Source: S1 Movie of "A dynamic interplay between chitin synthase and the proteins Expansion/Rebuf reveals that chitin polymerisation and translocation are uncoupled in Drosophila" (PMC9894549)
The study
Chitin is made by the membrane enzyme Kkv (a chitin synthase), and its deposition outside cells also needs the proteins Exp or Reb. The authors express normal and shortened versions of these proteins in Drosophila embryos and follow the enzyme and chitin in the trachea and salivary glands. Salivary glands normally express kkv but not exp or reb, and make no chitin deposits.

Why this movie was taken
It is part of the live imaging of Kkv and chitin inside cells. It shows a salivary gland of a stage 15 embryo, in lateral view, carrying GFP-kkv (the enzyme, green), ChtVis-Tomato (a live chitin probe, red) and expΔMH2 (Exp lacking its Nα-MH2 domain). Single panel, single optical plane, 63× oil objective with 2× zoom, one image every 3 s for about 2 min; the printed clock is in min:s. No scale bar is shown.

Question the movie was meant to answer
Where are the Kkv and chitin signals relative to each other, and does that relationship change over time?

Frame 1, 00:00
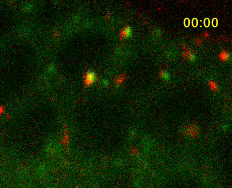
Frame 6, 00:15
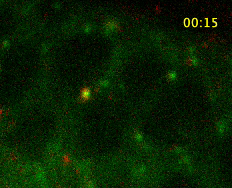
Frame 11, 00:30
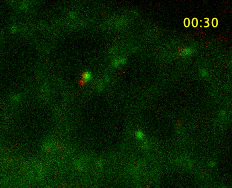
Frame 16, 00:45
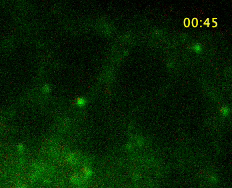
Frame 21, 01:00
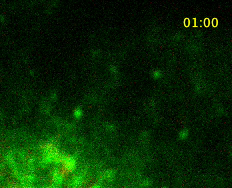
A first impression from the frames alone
Chitin changes position around one moving Kkv vesicle: it leads, merges, lags with a gap, rejoins, then lies on another side. Seen: ChtVis-Tomato lies on the leading side of GFP-Kkv until about 00:06, largely overlaps it at 00:12-00:15, is left behind with a gap at 00:18-00:21, is close again by 00:30, and at 00:33 lies on a different, trailing side after Kkv jumps back. Known: membrane-less chitin puncta that do not colocalise with Kkv vesicles have been reported in glands lacking Exp and Reb. Inference: polymer and enzyme are distinct bodies with a loose or elastic connection, perhaps a nascent chain still held by the synthase or polymer attached to the cytosolic face, rather than cargo filling one vesicle. A fixed channel offset cannot give both leading and trailing positions, but sequential channels and rotation out of the plane could add to the apparent separations. Chance meeting of separate bodies remains possible.

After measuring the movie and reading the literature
Chitin blob lingers near its enzyme vesicle
In two fly salivary gland movies, one vesicle each carrying the chitin-making enzyme (2 of 34 followed) has a chitin speck that moves apart and then lies close beside it again, which could mean a loose link or just crowding, while part of the apparent offset is only a misalignment of the two colour channels.

The separation of chitin from this Kkv vesicle is real and already shown in the paper; what follows it is only weak evidence for a lasting link.

The link cannot be tested directly here. There is no membrane marker in the movies, no registered simultaneous volume and no live control genotype. After the two bodies part in S1 (frames 7-11) their steps are not correlated (r=0.24, p=0.42, four steps), and a free random walk fits S1 (p=0.33). A census finds a resolved, lasting chitin satellite on 1 of 22 tracks in S1 and 1 of 12 in S2.

The reader saw one chitin spot moving round one vesicle. Two corrections are needed. First, red sits about 3 pixels (0.25 µm) left of green throughout S1 and about 3 pixels right in S2; Methods describe no registration. This makes constant small overlaps in the live movies unsafe as signs of polymer emerging on one side. The fixed-tissue evidence was not tested. Second, there are two chitin signals: one on the vesicle, and one beside it. The second body lies ahead in frames 1-4, sideways in 5-6 (so the full merging is mostly the offset), is left behind by 1.4 µm at 00:21, and is 0.6-0.8 µm away through 00:30, mainly because Kkv returned. In frames 7-11 both are separate peaks within the red channel, which no colour offset or timing can make. The side change at 00:33 rests on one frame during a 23-pixel jump.

For a loose link: steps are shared over S1 frames 1-12 (r=0.81, p=0.0005), though the fit searched near Kkv and half the frames precede the gap, and in S2 frames 14-25 (r=0.61, p=0.03). In S2 a satellite stays within 11.4 pixels for 12 frames, on different sides; a free walk does so in 1.5% of trials, but in 13.6% for frames 19-25. This is one object, tested after the fact, and it may not be the body that left earlier. Random placement makes a chance neighbour unlikely. Confinement or shared flow would explain the same data.

The paper uses this pair in Fig 4O at 00:00, 00:18 and 00:21 as detachment, and S2 to 00:09. Its model, drawn in Fig 7, already has polymer held at Kkv and then released. The nearest earlier work opened, PMC4305360, reports particles away from Kkv vesicles but, in the passages read, no tracking. New is only the later closeness in two vesicles, and the channel shift.

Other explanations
1. Fixed channel offset: shown in both movies, explains the constant 3 px sideways part and much apparent partial overlap. Cannot make two peaks in one channel. Certain as a contribution, excluded as the whole.
2. Sequential channels plus motion: best lag -0.25 frame lowers the residual only from 5.08 to 4.39 px; frames 1-4 and 12 need opposite signs; the gap persists in S1 frames 10-11 with green nearly still. Could explain frame 12. About 10% as main cause.
3. Clean release as the authors say, then slow cytoplasmic diffusion: fits S1 frames 6-8, B's near stillness and the uncorrelated steps in 7-11. Less good for S2 frames 14-25. About 35%.
4. Shared confinement or flow without a link: fits B lying on Kkv's recent path, and joint steps in both movies. About 25%; not separable from a link here.
5. Chance neighbour or a different spot: about 10% for S1; 30% that the returning spot in S2 is a different one.
6. GFP bleed-through as A: late green spots show red/green of only 0.07 against 0.36-1.05 for A in frames 1-11. Unlikely as main source.

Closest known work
Nearest: PMC9894549 (source, opened): same pair, same separation, and a model of polymer at the cytosolic face that is released. Left as new: only that the separated body stays within about 1.4 µm and lies close again, in 2 vesicles, plus the channel shift. PMC4305360 (opened at passages): Kkv-GFP alone in salivary glands gives chitin particles that do not colocalise with Kkv vesicles, no tracking in the passages read; in S2 cells they often colocalise. PMC12431666 (opened at passages): Kkv makes intracellular chitin punctae; no pair tracking in passages read. PMC11546553 (opened at passages): Phytophthora chitin synthase binds long chitin tightly in vitro but translocates it by itself. PMC9556331, PMC10409773: abstracts only, structures. Searches 16-18, 25, 26, 30 found no tracking of chitin around synthase vesicles.

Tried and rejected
Single-centroid tracking mixed two red bodies; replaced by the two-component fit. Lag and velocity regression gave nothing consistent (backward y r=-0.55, forward y r=0.15). Late S1 cross-correlation scattered near the bright aggregate, so the shift rests on earlier frames. Free walk on S1: not significant. Joint steps in sub-windows of S1: frames 1-6 r=0.86 p=0.15; 7-12 r=0.87 p=0.08 (carried by the frame 12 jump); 7-11 r=0.24 p=0.42. An argument that other red spots stood still at the frame 12 jump is withdrawn: two did, but another went from (184,50) to (176,54). A red streak ahead of the pair in frame 2 was not pursued; motion blur is possible.

